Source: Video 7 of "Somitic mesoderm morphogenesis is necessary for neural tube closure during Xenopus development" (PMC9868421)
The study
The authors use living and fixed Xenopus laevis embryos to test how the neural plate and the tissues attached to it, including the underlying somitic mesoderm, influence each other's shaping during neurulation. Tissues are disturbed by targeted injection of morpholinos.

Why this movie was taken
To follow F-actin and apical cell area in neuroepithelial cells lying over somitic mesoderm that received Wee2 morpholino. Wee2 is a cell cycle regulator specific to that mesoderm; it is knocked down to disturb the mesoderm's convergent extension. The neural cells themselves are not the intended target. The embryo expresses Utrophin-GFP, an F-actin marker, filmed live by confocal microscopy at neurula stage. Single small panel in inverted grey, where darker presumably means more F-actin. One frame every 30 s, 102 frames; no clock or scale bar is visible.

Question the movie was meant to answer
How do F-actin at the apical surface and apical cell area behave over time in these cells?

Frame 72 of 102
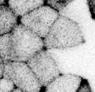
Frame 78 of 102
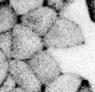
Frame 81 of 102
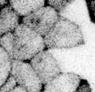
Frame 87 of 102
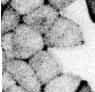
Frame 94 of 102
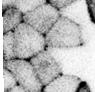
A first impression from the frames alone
A medial actin pulse beside the node comes just before the node opens into a real junction. Seen: for about 20 frames after the near-synchronous pulse the node stays a short, dense, upright block. At 76-81 the wedge gathers medial actin right next to it, ending as two foci. By 84 the node is X-shaped, at 87 it is two foci with a thinner waist, and at 90-96 it is a longer, thinner contact. Known: in other epithelia, medial actomyosin in cells at the ends of or beside a new junction can help it grow. Inference: pulses that fail to hold area loss may still do lasting work by pulling a new contact open. Sustained apical constriction would then be weak while pulse-driven neighbour exchange persists. The notes treat pulses and exchange mostly as separate processes. There is only one event, and the wedge is not one of the two cells that separate, so the geometry of any pull is uncertain.

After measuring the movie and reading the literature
Contact turned long before the actin pulse
In one event in one movie, a patch of actin appears beside an actin-rich meeting point of four frog neural cells before that point lengthens into a clear contact, but the point had already turned to its new orientation about 15-20 minutes earlier and lengthened fastest only after the patch faded, so there is no support for the patch pulling it open.

The first reader proposed that a medial actin patch in the wedge-shaped cell opens the neighbouring actin-rich node into a lasting contact. The tests of cause (ablation, myosin imaging, many exchanges) cannot be run here: there is one event in one morphant movie.

The pieces are real. The wedge gathers a strong medial patch at frames 78-83 (95 grey levels above its median at frame 79, against 21±8 in frames 1-46), and its area falls from 756 to 665 pixels. The node looks X-shaped at 84 and like two foci at 85-90. An unlabelled neighbour stays constant, so this is not a global brightness change.

The order is the problem. The node began as a horizontal bar, was square at frames 36-46 and vertical by about 47: the contact took its new axis 15-20 minutes before the patch, and before the first strong wedge pulse at 49. Around the patch it lengthened by less than a pixel, with spot separation 5.0-5.2 before, 4.8-5.1 during and 5.3-5.5 after. Part of that apparent opening may be the block dimming (inference). Rapid lengthening came at 93-100, from about 6 to 10 pixels, as wedge and node actin fell.

Of three wedge pulses, one (79) is followed by a clear lasting gain; one (69) coincides with a small gain; one (49) cannot be scored. Growth after 79 is matched by 53% (6 frames) or 21% (10 frames) of other start frames, and wedge actin does not predict growth. This leaves room for a small late contribution, and the wedge's contraction at the patch counts in its favour.

Geometry argues against a pull. The wedge shares the new contact. In the fly germband, it is contraction of the end cells that promotes lengthening. Relaxation of the wedge is not a good alternative: its area is flat in the fast phase. The left end cell shrinks then, from 929 to 829 pixels, which fits end-cell pulling, but its segmentation is unstable earlier.

A control-movie node opens after patches in a constricting end cell, by eye only. Movies 3 and 5 cannot resolve this.

Supplementary Figure 3C shows this very field with arrowheads on the patch. The paper reports exchanges as unaffected, from other examples, and does not link the two. Figures 4 and 5 add nothing on exchanges. Related work says exchanges cease when apical constriction starts, so this one is mildly notable.

Verdict: a real pulse and a real exchange, partly mis-timed. The causal reading is not supported.

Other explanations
1. Wedge pulse pulls the contact open (first reader), ~10%. For: patch and a 12% wedge area drop precede the X shape by 3-5 frames. Against: the axis changed 30-40 frames earlier; gain <1 px; clear lasting gain after 1 of 3 pulses; wedge actin does not predict growth (r -0.44, null p 0.60); the wedge shares the contact, and in fly germband blocking medial networks in sharing cells did not stop resolution (5/7 against 10/10 controls) while blocking end cells left 4/7 unresolved.
2. Relaxation of the wedge lets the contact grow, ~5%. For: wedge actin falls as the contact lengthens. Against: wedge area recovers only 674 -> 700 px by 90-93 and is then flat (702, 694) in the fastest phase.
3. End cells pull, ~10%. For: the left (end) cell's medial actin also rises at 79-83 and its area falls 929±4 (90-93) -> 829±12 (98-102) while the contact lengthens. Against: its actin correlation is null (r 0.37, p 0.79), its segmentation is unstable earlier (sd up to 383 px), and the other end cell (top) is flat or falling; the nominal top-cell r 0.59 sits at the lag limit in 1 of 6 cells and I do not trust it.
4. Dimming of the node reveals existing foci: ~30% for the 84-90 stage alone, compatible with the best explanation; does not explain 93-100.

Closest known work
Nearest: PMC4775222 (opened): fly germband contacts lengthen in pulses tied to contraction of cells at the contact's ends and expansion of the cells sharing it; ablation tests cause. Same: medial pulses near a resolving four-cell vertex. Differs: organism, 110 edges against 1 here, and here the pulsing cell is a sharing cell. PMC9340557 (opened): Xenopus neural plate exchanges cease once apical constriction starts; here one exchange finishes amid medial pulses. PMC6115189 (opened): polarised exchanges, with junctional Myl9/Prickle2 pulses, in Xenopus neural plate. PMC9868421 (source, opened): pulses and exchanges reported separately. PMC11756375 (title/abstract only): rotating interfaces in fly. Left as new: only the untested coincidence of one patch with one late opening.

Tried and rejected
First took the central lower node for the one meant; the X shape at 84 identifies the upper-left node. One-dimensional two-peak fits are unreliable before ~45 and at 49-53; the 2D fit is also unreliable at 63-68 (spread 0.7-1.8 px), so my earlier 'flat, -0.02 px/frame' before the patch is not relied on. Cross-correlation of six cells' medial actin with growth: 5 of 6 null, 1 at the lag limit and discounted. The width measure detects the visible horizontal-to-vertical switch, so its small change at 77-89 is informative. Wedge relaxation was tested by area and not supported in the fast phase; watershed area may be biased by the dark patch itself. Three literature searches gave nothing closer.

